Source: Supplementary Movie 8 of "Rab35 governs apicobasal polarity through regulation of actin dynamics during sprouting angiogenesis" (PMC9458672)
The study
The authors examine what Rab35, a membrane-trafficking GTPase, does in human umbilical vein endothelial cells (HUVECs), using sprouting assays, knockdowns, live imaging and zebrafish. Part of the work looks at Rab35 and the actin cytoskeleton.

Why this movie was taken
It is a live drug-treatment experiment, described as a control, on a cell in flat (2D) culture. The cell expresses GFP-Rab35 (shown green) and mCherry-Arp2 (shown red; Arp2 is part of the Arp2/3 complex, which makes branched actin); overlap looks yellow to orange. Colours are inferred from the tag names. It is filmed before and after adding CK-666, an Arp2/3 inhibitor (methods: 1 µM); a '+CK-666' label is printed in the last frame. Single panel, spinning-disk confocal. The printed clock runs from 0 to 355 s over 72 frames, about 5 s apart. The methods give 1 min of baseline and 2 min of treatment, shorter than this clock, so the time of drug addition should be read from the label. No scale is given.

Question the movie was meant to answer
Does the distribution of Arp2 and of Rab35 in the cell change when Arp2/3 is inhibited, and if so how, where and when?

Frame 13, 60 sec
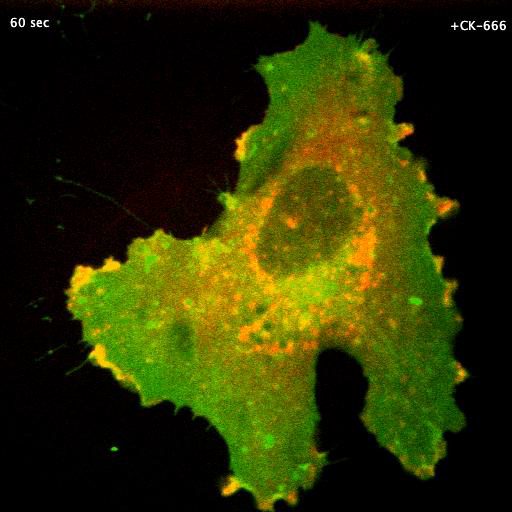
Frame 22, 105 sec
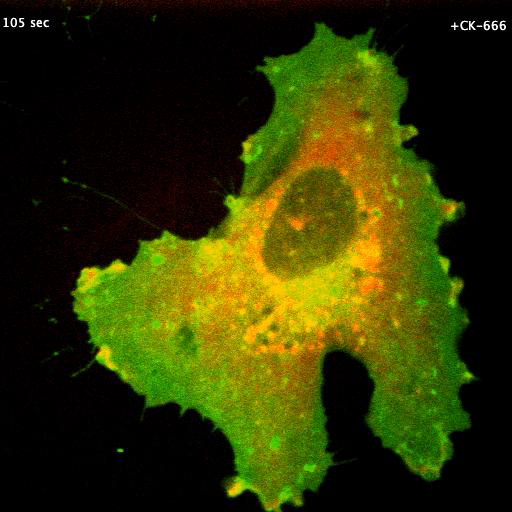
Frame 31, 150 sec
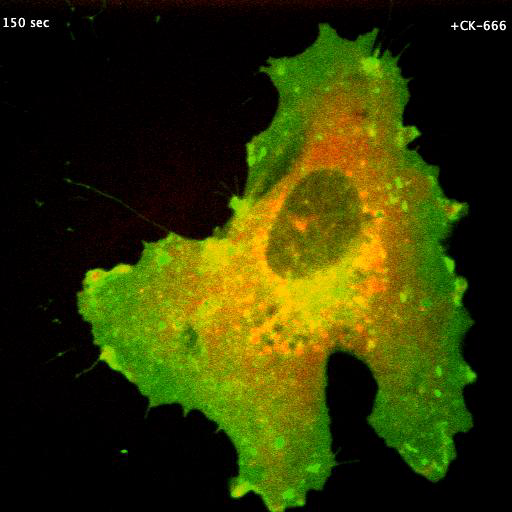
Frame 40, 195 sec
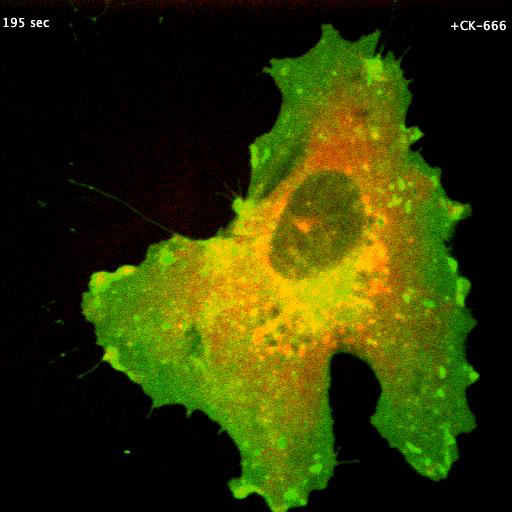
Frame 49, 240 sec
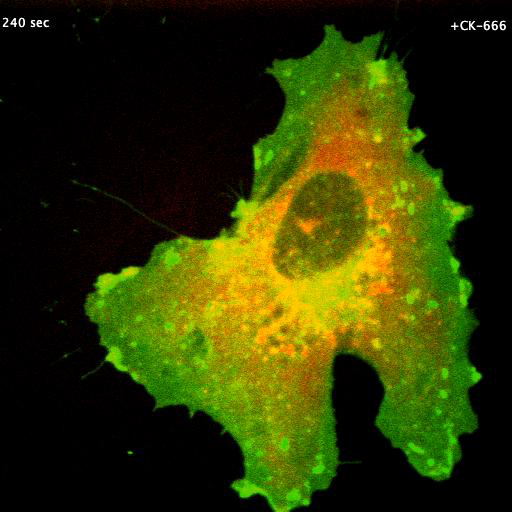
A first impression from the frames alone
Edge lobes switch from Arp2-rich and Rab35-poor to Rab35-rich and Arp2-poor. Seen: before treatment several outer right rims carry strong Arp2 and little extra Rab35. After the label the same lobes lose Arp2 and then gain Rab35 over one to three minutes, rather than just keeping what they had. Background: Rab35 has been linked to PI(4,5)P2 control, Arf6 antagonism and fascin recruitment in other cells. Inference: a branched network may limit Rab35 loading at the rim, or Rab35 membrane may pile up where endocytosis or lobe turnover has stalled. A slack, folded or thickened lobe could give the same rise passively.

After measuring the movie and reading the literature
Rab35 brightening at cell-edge lobes after Arp2/3 inhibitor
In the one cell filmed, edge lobes lose Arp2 after an actin-branching inhibitor and end up brighter for Rab35, but about four fifths of that relative brightening appears in a single frame where the recording jumps, it is largest where Arp2 also goes up, and it was not seen in two other drug movies.

What cannot be tested comes first. The movie has no neutral membrane marker, no 2D vehicle partner and no frames during drug addition. It shows one cell, and the effect was not seen in either of the two other movies that could test it.

Before the drug, the right edge carries ruffles rich in Arp2 and slightly rich in Rab35. The first reader saw them become Arp2-poor and then Rab35-rich. The end points are broadly right: Arp2 falls after frame 13 in 18 of 18 unselected edge tiles, and Rab35 ends above its starting ratio in 16 of 18. The ordered switch is not supported.

About 80% of the Rab35 gain relative to nearby lamella appears between frames 12 and 13, whether lobes are chosen after the jump, before it, or not chosen at all (77, 79 and 82%). That step is ten times the usual scatter and coincides with a 6.7 px displacement and sharper rims. It follows the first labelled frame, so it probably marks the pause for drug addition. Average Arp2 in the tiles barely changes across it (2.81 to 2.73), then halves. In 6 of 18 tiles, however, Arp2 had already dropped by over 20%, so the drug may have been acting unseen.

A switch predicts that Rab35 rises where Arp2 falls. The reverse holds: across tiles both proteins change together at the step (rank correlation 0.81), and later Rab35 rises most where Arp2 falls least (0.49). Folding, thickening or refocus would do this; colour leakage may add to it. None is proven, since mean edge red does not step up and substrate fibres barely change.

A slower process remains. After the jump 9 of 18 tiles rise further and 3 fall (p = 0.06). Nine interior patches without earlier Arp2 enrichment gain about as much as 11 edge patches, so prior Arp2 is not required. These patches were picked for late brightness, so only their comparison is safe.

In Movie 12 one lobe bright in both colours dims in both. Movie 6 shows puncta, and Fig 6c shows a Rab35-bright ruffle gone. An edge-ratio rise in Movie 6 comes with severe bleaching.

The paper reports Arp2 leaving the cortex and Rab35 collapsing into puncta, and Fig 6e, from this cell, pictures Rab35-bright lobes without Arp2. What is left is modest: Rab35 persists or brightens slightly at some lobes of one cell. A membrane marker, a vehicle run and uninterrupted recording would settle it.

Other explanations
A. Branched actin limits Rab35 loading at the rim (first reader). For: end state in 16 of 18 tiles. Against: positive, not inverse, co-variation; most gain precedes most Arp2 loss; interior patches without Arp2 gain as much; 0 of 2 movies repeat it. About 6%.

B. Rab35 membrane piling up where endocytosis or turnover has stalled. For: patches are static and grow slowly, edge and interior. Against: no endocytosis readout or membrane marker; indistinguishable from folding. About 25% as contributor to the slow part, overlapping with (2) above.

C. Bleaching or display drift alone. Against: ratios are local and 2-3 of 18 tiles do not rise; but mean green in the cell rises 110 to 133, so absolute values are unsafe. About 5%.

D. Vehicle, pipetting or temperature effect. Not testable here. About 20%, may combine with any of these.

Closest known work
PMC9458672 (source, opened) is nearest: same cell and drug, Arp2 leaves cortex, Rab35 into puncta, edge lobes still Rab35-bright in Fig 6e. Left as new: only that Rab35 patches persist or grow at some edge lobes after Arp2 falls, in one cell.
PMC4072770 (opened in passages): Arp2/3 inhibition in MCF10A abolishes lamellipodia and weakens membrane-cortex attachment; similar slack edge, no Rab35.
PMC5902610 (opened in passages): Rab35 relocates to circular dorsal ruffles on PDGF; same Rab35-ruffle link, no Arp2/3 inhibition in those passages.
PMC7265315 (not opened, abstract only): Arp2/3 inhibition moves a sterol probe inward in fission yeast.
Searches 27-29 and 32-35 gave no report of Rab35 rising at lobes that lose Arp2.

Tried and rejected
My first 'Arp2-poor edge' control (4 windows) is withdrawn as a clean control: those windows were Arp2-rich before the jump (about 2.0) and were poor only from frame 13. They lost Arp2 across the jump (1.91 to 1.08) without gaining Rab35 (1.18 to 1.11), which speaks against a switch.
Lobes chosen at frame 13 risked selection bias; replaced by frames 10-12 and unselected tiles, same result.
Whole-edge band gave the same step (right-edge green 0.87 to 1.00). A border-touching edge class gave only 2 objects and was dropped. Substrate fibres did not prove refocus; interior sharpness fell slightly at the step. Six left lobes: step p = 0.09, late p = 0.56. Movie 12 edge measures are confounded by bright mitochondria, so its lobe was judged by eye.

